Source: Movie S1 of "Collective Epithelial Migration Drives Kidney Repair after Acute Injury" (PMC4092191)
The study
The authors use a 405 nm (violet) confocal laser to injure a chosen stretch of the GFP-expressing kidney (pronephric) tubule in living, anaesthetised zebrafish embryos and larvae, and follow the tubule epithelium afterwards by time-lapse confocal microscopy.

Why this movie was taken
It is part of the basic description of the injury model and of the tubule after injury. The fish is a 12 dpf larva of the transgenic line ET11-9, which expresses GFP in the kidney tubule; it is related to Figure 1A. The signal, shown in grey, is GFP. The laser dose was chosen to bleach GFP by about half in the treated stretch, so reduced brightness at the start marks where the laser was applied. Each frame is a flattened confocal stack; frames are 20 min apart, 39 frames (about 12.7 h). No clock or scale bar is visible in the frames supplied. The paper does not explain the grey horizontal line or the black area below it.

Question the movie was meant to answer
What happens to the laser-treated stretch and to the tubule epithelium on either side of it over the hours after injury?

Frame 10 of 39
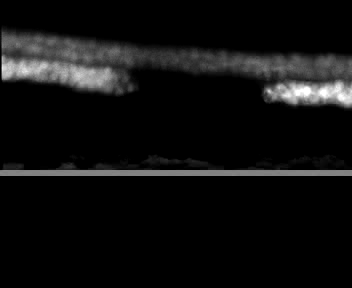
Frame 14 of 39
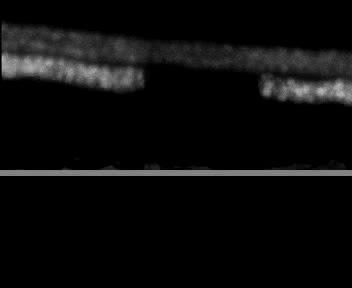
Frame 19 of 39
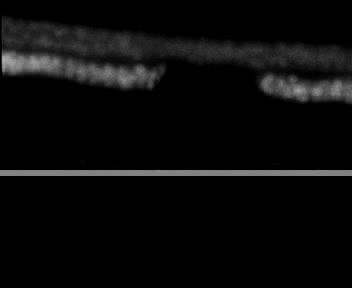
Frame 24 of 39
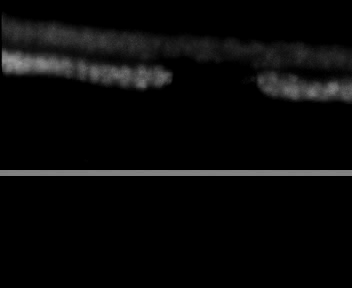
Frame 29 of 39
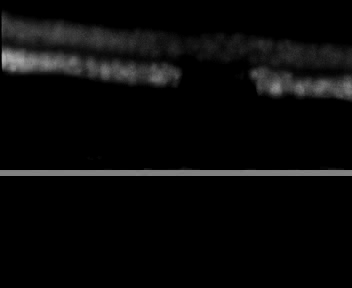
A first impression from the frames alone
The neighbour's dim stretch seems to shorten while still continuous, with its borders keeping pace with the open wound's fronts. Seen: at frame 10 the neighbour is dim and thin over about the same length as the treated gap. As the treated fronts advance, the brighter, thicker parts of the neighbour also extend inward on both sides. By frames 29-32 its dim stretch is clearly shorter (by eye, between a third and a half), yet no gap is open. Inference: a lightly injured epithelium may be replaced without opening, its healthy flanks converging while damaged cells are compacted or lost one by one, in parallel with open-gap repair next door. Alternatively, the treated tubule may drag its neighbour. A trivial explanation must be excluded first: out-of-focus light from the bright treated ends could brighten the neighbour beside them and so move with the fronts.

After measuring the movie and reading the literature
Neighbouring kidney tubule shortens, then opens its own gap
In one zebrafish larva, cells in the tubule next to a laser-cut kidney tubule drifted inward for hours while that tubule still looked whole, more slowly than the wound edges, and it then broke open too; whether it was pulled, or was itself lightly damaged and closing, is untested.

What could not be tested comes first: the stacks are flattened, there is no death marker, and no fish has a lone tubule given a low dose. Cause therefore stays open.

In this larva one kidney tubule was cut with a violet laser and its surviving ends moved in to close the gap. The first reader saw the neighbouring tubule, dim over the same stretch, seem to shorten while still whole, and suggested repair without opening.

The movement is real in this one neighbour. Texture in the half farthest from the treated tubule converged 36 px, about 15 um, between frames 10 and 32, against 80 px in the treated tubule. The tracker recovered planted shifts of 0, 10 and 36 px, and found convergence in 12 of 12 settings. Glow cannot be the cause, since the two textures move by different amounts, though it probably adds to the dimness: a neighbour with no evident lesion in Movie S5 dims beside its gap too.

The rest holds less well. The borders do not keep pace: the neighbour moves at 0.20-0.29 of the treated rate in frames 10-20 and 0.50-0.72 in frames 25-29. The dim stretch is not one lasting object: its contrast mostly fades by frames 17-21, a new dark zone appears at 25-27, and a gap is open at 33. The core did not shorten from frame 10 to frame 25. Compression blocks make sharp edges untrustworthy.

Two readings are about equally likely. In one, the neighbour was lightly damaged, lost cells late, and closed by the usual collective movement; its share of movement doubles, at steady treated pace, as its own dark zone appears. In the other, it was pulled by the tubule beside it. Several measurements favour pulling or shared movement: far flanks moved as much as near ones, the right far flank moved more than the near one, and S4 and S5 show similar patterns. The share also stops rising after the gap opens.

Movie S4, one of two other movies with a usable neighbour, shows a dim patch narrowing from about 107 to 16 px with no full-width gap, but a small hole nears background. Closure without opening fails in S1 and is merely not excluded in S4.

The paper does not describe the neighbour's movement or gap; Figs 1, 2, 4, S2 and S3 were checked. It uses the contralateral tubule as non-injured in other experiments. In this one fish the neighbour was not a clean control. The nearest opened papers show migration into open gaps; the searches found no report of this.

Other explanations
1. Drag or shared tissue movement (about 0.4, as likely as the first). For: far flanks move as much as or more than near ones; left-flank velocities correlate 0.92 with the treated tubule in f23-32 (0.40 in f10-23; shared jitter inflates this); the gap-free S5 neighbour's left flank shifts 19 px beside treated 48. Against: the doubled share at steady treated pace (12 of 12 settings), unless damage softened the neighbour's core so it yielded more; framewise convergence correlates -0.36 in f10-23, though +0.52 in f23-32.
2. Out-of-focus light as the whole account (about 0.05). Against: textures move 31 against 55 px; early left border x127-132, treated bright edge x108. It probably causes part of the dimness: the S5 neighbour dims beside its gap, 0.93 to 0.61-0.82, so the S1 dimness alone does not prove damage.
3. Seamless replacement with no opening (about 0.05). Fails in S1 (gap at f33). S4 alone leaves it open, with a near-background hole.
4. Rotation or foreshortening (about 0.1). Tubules rise up to about 20 px. Strain is about 23% for the near pair against 12% for the far pair in f10-32, so uniform foreshortening cannot explain all; it may add some.

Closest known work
Nearest: PMC4092191 (source, opened): same model, flanks migrate collectively into an open gap in the treated tubule. Left as new: the neighbour's own inward movement before its gap, in one fish, and its narrowing dim patch in a second (S4).
PMC6131511 (opened, passages): pronephros laser injury, flanks close an open gap; the passages read show no shortening of a still-continuous duct.
PMC9455417 (opened, passages): an 80 um gap bridged in about 2 h; open gap again.
PMC9322613 (abstract only): directed migration after pronephros injury. PMC8860846 (abstract only): extrusion of dying cells without loss of barrier, the general principle behind closure without a gap. Searches; absence from these is not proof of absence.

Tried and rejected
Sigmoid fits of the brightness border: unusable after about f17, step sinks to residual level. Sharp edges: compression blocks. Skin as reference. Velocity correlation as proof of drag: shared jitter. My first argument that drag should fade because treated fronts slow: wrong, their pace is steady in f10-29. A rise of the ratio to 0.9: not robust, 0.48-0.69. S2 and S3 as controls: no clear neighbour.

